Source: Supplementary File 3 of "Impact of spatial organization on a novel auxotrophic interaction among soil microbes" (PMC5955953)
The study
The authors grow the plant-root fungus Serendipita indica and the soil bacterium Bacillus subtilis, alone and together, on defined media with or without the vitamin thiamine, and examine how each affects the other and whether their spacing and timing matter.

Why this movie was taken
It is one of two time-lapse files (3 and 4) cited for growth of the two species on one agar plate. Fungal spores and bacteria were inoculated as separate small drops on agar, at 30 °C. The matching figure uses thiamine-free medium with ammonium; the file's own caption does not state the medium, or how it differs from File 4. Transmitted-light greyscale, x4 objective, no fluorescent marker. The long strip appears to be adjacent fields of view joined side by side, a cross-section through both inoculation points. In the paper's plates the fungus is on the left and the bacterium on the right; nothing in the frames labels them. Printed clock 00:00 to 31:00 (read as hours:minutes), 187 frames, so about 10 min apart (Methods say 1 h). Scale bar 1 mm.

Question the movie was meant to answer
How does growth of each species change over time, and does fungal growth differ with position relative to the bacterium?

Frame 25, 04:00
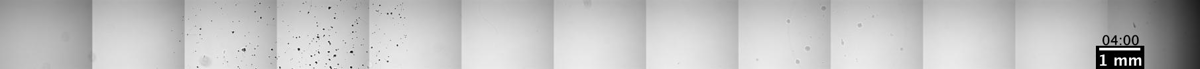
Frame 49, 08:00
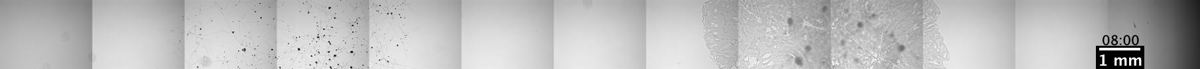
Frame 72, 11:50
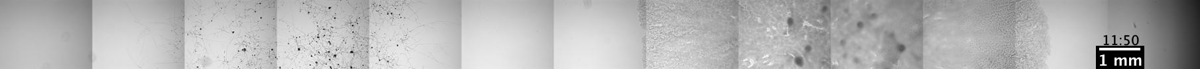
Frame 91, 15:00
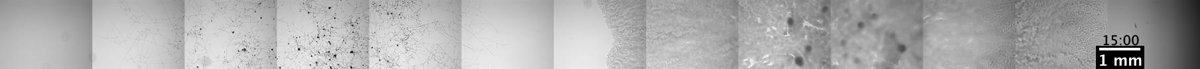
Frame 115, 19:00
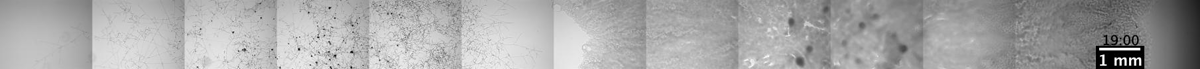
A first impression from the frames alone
The delay before asymmetric branching is about what small-molecule diffusion would need. Bacterial biomass expands sharply at about 05:10-07:00, and facing-side branching pulls ahead from about 13:30, roughly 7 hours later, across a gap that narrowed from about 7 to under 4 mm. Assuming a typical small-solute diffusion coefficient in agar of about 5x10^-10 m2/s, crossing 5 mm takes roughly 7 hours (L squared over 2D). The order and delay fit a diffusing bacterial product, possibly a vitamin, better than contact or a fast volatile. This is a scale argument, not a measurement, and fungal developmental timing could coincide.

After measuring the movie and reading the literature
Bacteria-side fungus keeps growing while the rest stalls
Fungus facing the bacteria pulls ahead about 12-14 hours into the movie, but fungus given vitamin B1 speeds up at the same hour on both sides, while most of the unsupplied patch stalls, so the delay cannot be read as the travel time of a bacterial product.

The test this claim most needs, onset against spacing in time-lapse, cannot be run: there is one thiamine-free co-culture movie. Stored thiamine was never measured. What follows is one plate against three control movies.

Serendipita indica cannot make thiamine. Here its spores sit on thiamine-free agar with a Bacillus subtilis drop about 9 mm away. The first reader saw bacteria spread at 5-7 h and the facing fungus pull ahead at about 13:30, and read the gap as diffusion time.

The timing holds. In the first millimetre outside the spore patch, facing and far sides are equal at 11 h; the facing side is 1.8 times denser at 13.5 h and 4.5 times at 18 h. It bends upward at 13.5 h (13.0-13.8). The distances do not hold: the gap is 9.3 mm at the start, 7.8 mm at 07:00 and 5.1 mm at 13:30, so the same formula gives 24, 17 or 7 h. A moving-source model puts anything from 2% to 32% of the source level at the facing edge by 13.5 h; the fungus's sensitivity falls inside that range.

The control is more telling. With thiamine in the agar (File 4), the outer millimetre bends upward at 13.8 h (13.5-14.2) on both sides. That hour therefore needs no arriving signal. What differs without thiamine is failure elsewhere: 10 of 11 patch bins fall below half their peak growth rate, all but the one nearest the bacteria; with thiamine, 0 of 10 do. Before that, the centre had grown as on thiamine (5.6- v 6.2-fold). Fungus alone without thiamine also grows and stops. The simplest reading is that stored thiamine, suggested by the authors, carries early growth and hides any earlier supply. Exhaustion is inferred, not seen.

Several measurements cut against a neat story. The far outer millimetre does not stall; it fails to accelerate. Stall times spread over 10.7-16 h. Neither stall nor regrowth is ordered by distance. Spore density already favoured the facing side inside the patch, and File 4 is denser. A two-line fit finds a bend in any curved trace.

The source paper reports the asymmetry, plots this movie's three curves including the centre bend (Fig. 4b), attributes it to a thiamine gradient, and shows that a thiamine block alone draws one-sided growth (Fig. S1). A solute is likely on that evidence, not on the delay. Reserves that postpone vitamin dependence are known in bacteria. What is left is the timing match with the thiamine plate, a modest point worth testing with spores of different thiamine load.

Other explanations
(1) Diffusion transit sets the delay (the reader), about 15%. For: right order of magnitude; the facing outer mm does accelerate at 13-14 h, and the one unstalled bin is the nearest. Against: File 4 bends at the same hour on both sides; 6.9 h is correct for 5 mm, but the measured gap gives 24 h (9.3 mm), 17 h (7.8 mm) or 7.2 h (5.1 mm). A moving-source model gives 0.017-0.32 of source maximum at the facing edge at 13.5 h and 0.004-0.19 at 11 h (D 3-8e-10). Fig. S2 shows about half-maximal growth at 1.5 ug/l and week-old supernatant held about 7.6 ug/l, a fraction of about 0.2, inside that range, so the model excludes little. Resumption deeper in the patch (about 16-20 h) is not ordered by distance (rho 0.06-0.25, p 0.49-0.87), nor is stall time (rho 0.04).
(2) Slow accumulation or late secretion by bacteria, about 10% as sole cause; not separable.
(3) Developmental timing alone: explains the hour but not the one-sidedness; part of the main explanation.
(4) Contact: the bulk front is about 5 mm from the spore patch at 13:30; single motile cells cannot be excluded.
(5) Volatile: the delay does not exclude it; one-sidedness, and a thiamine block giving one-sided growth, argue for a solute.
(6) Other bacterial products (Fig. 5: supernatant also raises growth when thiamine is present) could add to the facing side; but File 4 shows no facing advantage.
(7) Spore density: facing/far is already 2.1-2.4 inside the patch at 9-12 h, so part of the contrast is inoculum; it then rises to 3.7, while in File 4 it falls to 0.6.

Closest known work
Nearest: PMC5955953 (source, opened): same movie, asymmetry, time course with centre bend, thiamine gradient, spore-store suggestion. Left as new: only that the acceleration hour matches the thiamine plate and that 10 of 11 v 0 of 10 bins stall. PMC9666465 (opened at passages): vitamin-auxotrophic leaf bacteria use stored coenzymes for 1-3 (up to 9) doublings; same principle, but bacteria and no spatial source. PMC7574024 (opened at passages): B. subtilis supplies thiamine to Aspergillus nidulans by travelling along hyphae; same vitamin, but a non-auxotroph and contact delivery. PMC11440039 (opened at passages): same two species, rescue by ammonia; different nutrient, no onset timing. Other hits seen only as titles/openings.

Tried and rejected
My own earlier idea of a synchronous stall of the whole far side: withdrawn; stall times span 10.7-16.0 h and the far outer mm does not stall. My earlier 'no step at the facing edge' holds only inside the patch: the outer mm does bend up at 13.5 h, but so does File 4. Distance-ordered regrowth wave: none. Distance-ordered stall: none. Moving-source diffusion model: does not discriminate. Trough times in File 4 in a check often sit at the search-window start, so the a check half-peak test replaces them. Bacterial-front tracking in a check fails late and the automatic ring search found tile seams; a check fronts (5-17 h) and a ring read by eye were used.

